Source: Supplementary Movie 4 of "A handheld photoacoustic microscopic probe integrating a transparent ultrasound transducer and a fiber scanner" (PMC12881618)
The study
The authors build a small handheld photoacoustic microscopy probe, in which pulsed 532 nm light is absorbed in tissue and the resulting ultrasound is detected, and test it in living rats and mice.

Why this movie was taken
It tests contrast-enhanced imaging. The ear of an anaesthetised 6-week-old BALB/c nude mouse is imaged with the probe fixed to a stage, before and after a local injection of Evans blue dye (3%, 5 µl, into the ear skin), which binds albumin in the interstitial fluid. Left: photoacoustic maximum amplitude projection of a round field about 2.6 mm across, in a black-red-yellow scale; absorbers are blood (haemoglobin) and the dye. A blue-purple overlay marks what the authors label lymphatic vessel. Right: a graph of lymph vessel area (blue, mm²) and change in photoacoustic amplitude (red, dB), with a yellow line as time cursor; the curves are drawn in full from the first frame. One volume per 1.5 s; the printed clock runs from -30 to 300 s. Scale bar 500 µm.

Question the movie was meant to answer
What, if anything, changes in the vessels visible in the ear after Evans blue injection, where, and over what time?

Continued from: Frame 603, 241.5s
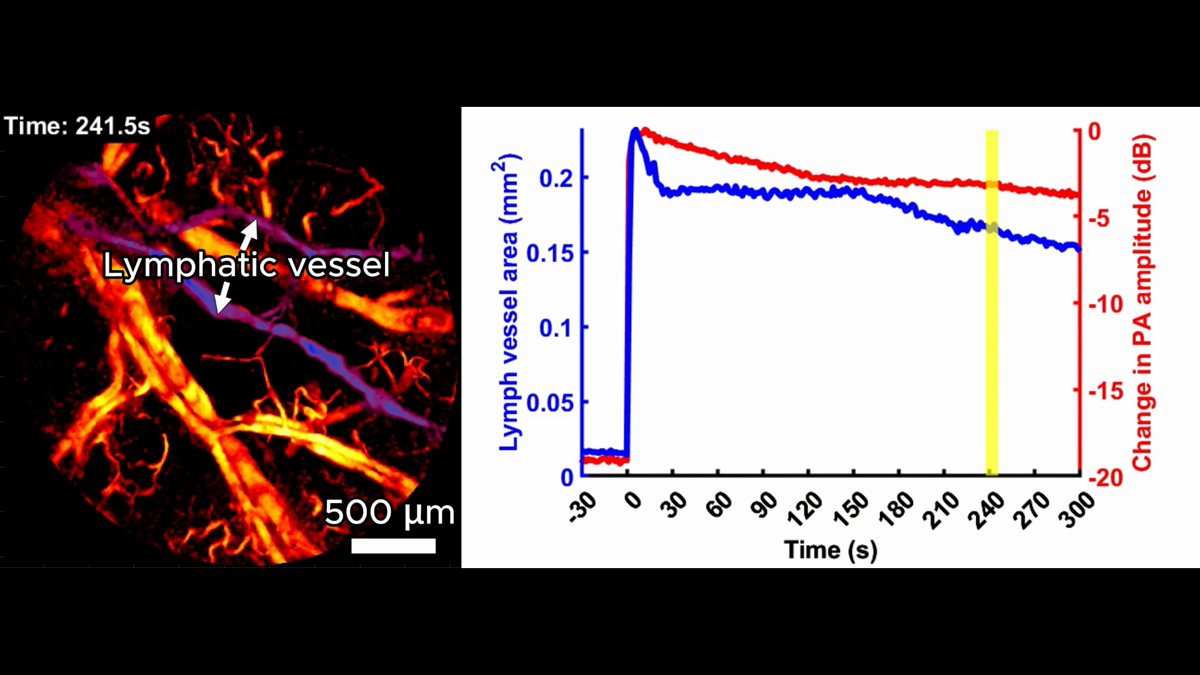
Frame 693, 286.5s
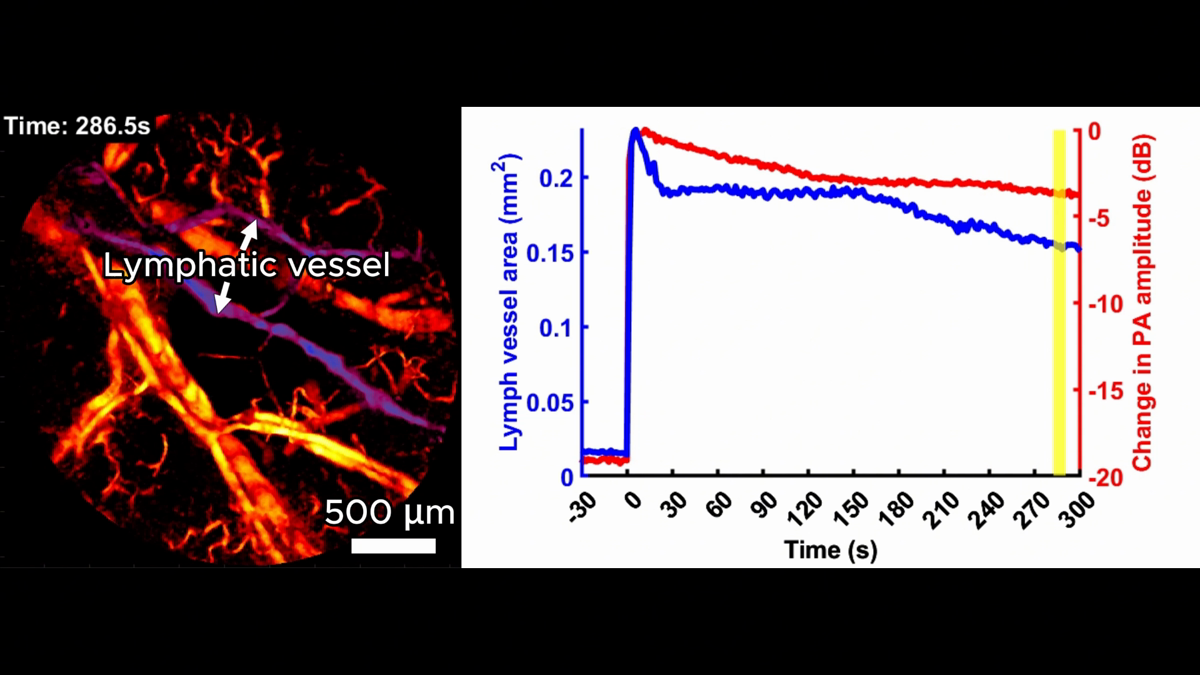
The lymphatics now lose dye-filled area and signal together. Area falls from about 0.167 to 0.154 mm² and amplitude from -3.2 to about -3.7 dB, leaving each near two-thirds of its peak. The loss is concentrated in the thinnest or faintest channels: the small twigs on the link between the two lymphatics drop out, the link itself fades to a faint strand, and the upper vessel's arm near the trunk's converging end is almost gone. The lower vessel keeps its beaded outline and strongly absorbing cores, with no visible inward wall movement. This favours weakly dyed channels falling below detection over collector narrowing.

Drainage and dilution of Evans blue probably contribute, and the haze near the converging end thins too, but blood vessels fade alongside. The fine branched vessel below the lower lymphatic breaks into faint pieces, and the upper trunk loses about a fifth of its displayed signal. Reduced red-cell filling could explain the fine vessel. Fading across both networks also fits a depth shift, and the skin near the upper edge slides back by several micrometres over the same period. The late decline therefore cannot be read purely as lymphatic clearance; much of the dye-filled network still persists nearly five minutes after injection.

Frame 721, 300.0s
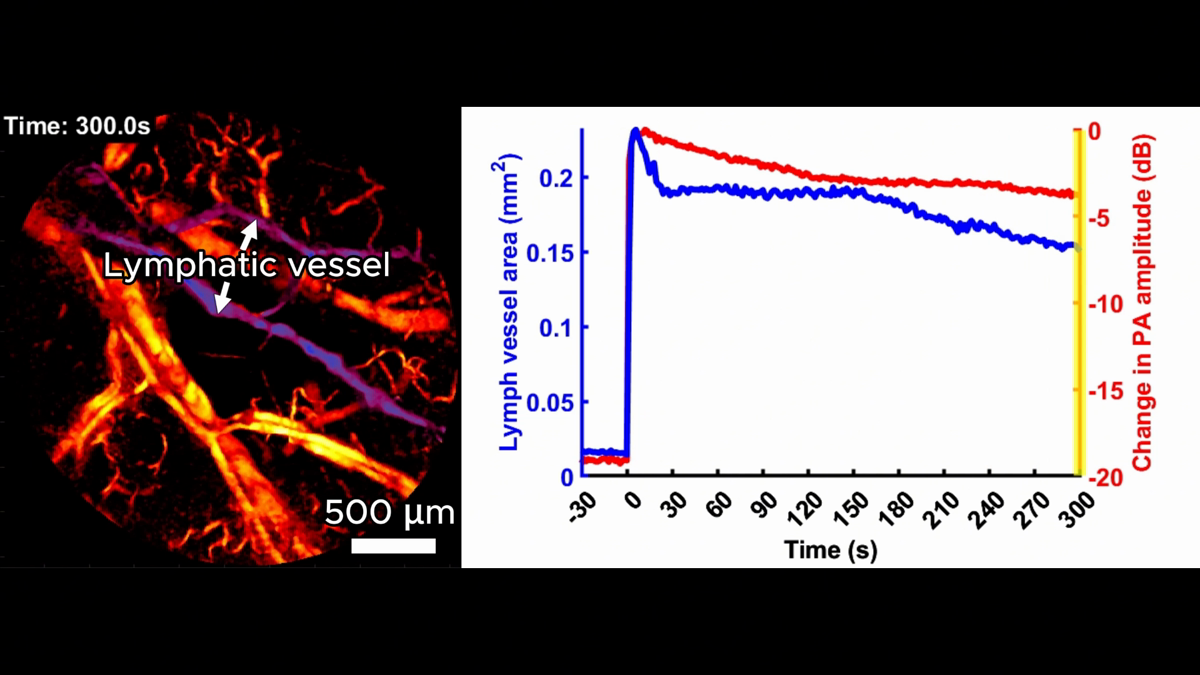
The lymphatics barely change over the last 13.5 s and still hold Evans blue at five minutes. Dye-filled area stays at about 0.15 mm², and amplitude near -3.7 dB, both within the traces' normal flicker. The lower vessel keeps its beaded outline and absorbing cores, and the faint link to the upper vessel persists. The fine blood vessel below it thins a little further, while the large trunks hold steady.

Over the whole movie, the lymphatics fill within seconds, then lose about a third of their peak area and amplitude. Amplitude remains about 15 dB above baseline, roughly sixfold, so clearance is far from complete. Continued supply from the injection depot, slow drainage under anaesthesia, or both could explain this. Pumping, flow direction and true narrowing remain unshown, and a focus shift may contribute to the decline.

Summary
The ear skin is served by blood vessels, which red cells outline, and by lymphatics, which drain fluid and protein but carry almost no absorber of their own. From -30 to 0 s only blood vessels show. By 1.5 s Evans blue has entered two lymphatics, probably driven by injection pressure; a haze, probably interstitial dye, appears near the end where the blood trunks converge, and the upper trunk loses about two-thirds of its displayed signal there. By 3.0 s dye has filled a gap in the lower lymphatic and a link between the two. Dye-filled area peaks near 0.23 mm² at about 4–6 s, falls to 0.19 mm² by about 25 s, holds until about 150 s, then declines to about 0.15 mm² at 300 s. Amplitude peaks near 11 s, falls to about -2.9 dB by 157.5 s, then drifts to -3.7 dB. Dilution and onward drainage probably cause much of this loss, with the injection depot perhaps resupplying dye. More of the upper trunk fades from about 67.5 s and a fine branched vessel from about 150 s, while the skin near the upper edge slides up to about 45 µm, so tilt or depth change may contribute.

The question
Lymphatic vessels invisible before injection become visible, along and across the upper blood-vessel pair and through the dark tissue between the trunks. The movie answers clearly what appears, where and when on its clock: compare -30 and 0 s with 1.5 and 22.5 s. Any pause for the injection is not recorded. Signal persists to 300 s, at roughly two-thirds of peak area and amplitude. It answers only partly why the signal declines (22.5, 112.5, 196.5, 241.5 and 300 s), because blood vessels fade too, the skin moves, and thin channels may drop below detection. Flow direction, pumping, true narrowing and clearance rate are not shown. Lymphatic identity rests on dye filling, distinct courses and the authors' overlay.

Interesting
1. The upper lymphatic fades sooner than the lower, although a branch links them, and its arm near the trunks' converging end is almost gone by 286.5 s. They may drain at different rates, or the lower may lie closer to the depot. I am confident of the early difference, when the skin had hardly moved, but not of its cause; skin movement may exaggerate it later. Fluorescent albumin or bead tracking, with the injection site moved, would test this.

2. The lower lymphatic keeps a beaded outline without visible rhythmic contraction. It may be a valved collector whose pumping is suppressed by anaesthesia, or too brief to catch. I am moderately sure it is a collector. Staining for Prox1 and smooth-muscle actin, and fast imaging in awake mice, would test this.

3. Blood signal is lost in two places: abruptly at the upper trunk's converging end by 1.5 s, and slowly in a fine tuft below the lower lymphatic, which fades from about 150 s and is nearly gone at 300 s. Swelling or constriction could be emptying these vessels of red cells. In the same study's epinephrine movie, signal falls across the whole field within about 80 s with little tissue movement. Here the lower trunk holds and some fine vessels grow clearer while the skin shifts unevenly, which favours a local cause or a tilt over general constriction. Confidence is low. Saline-injected controls with full depth stacks and a flow measurement would separate these.

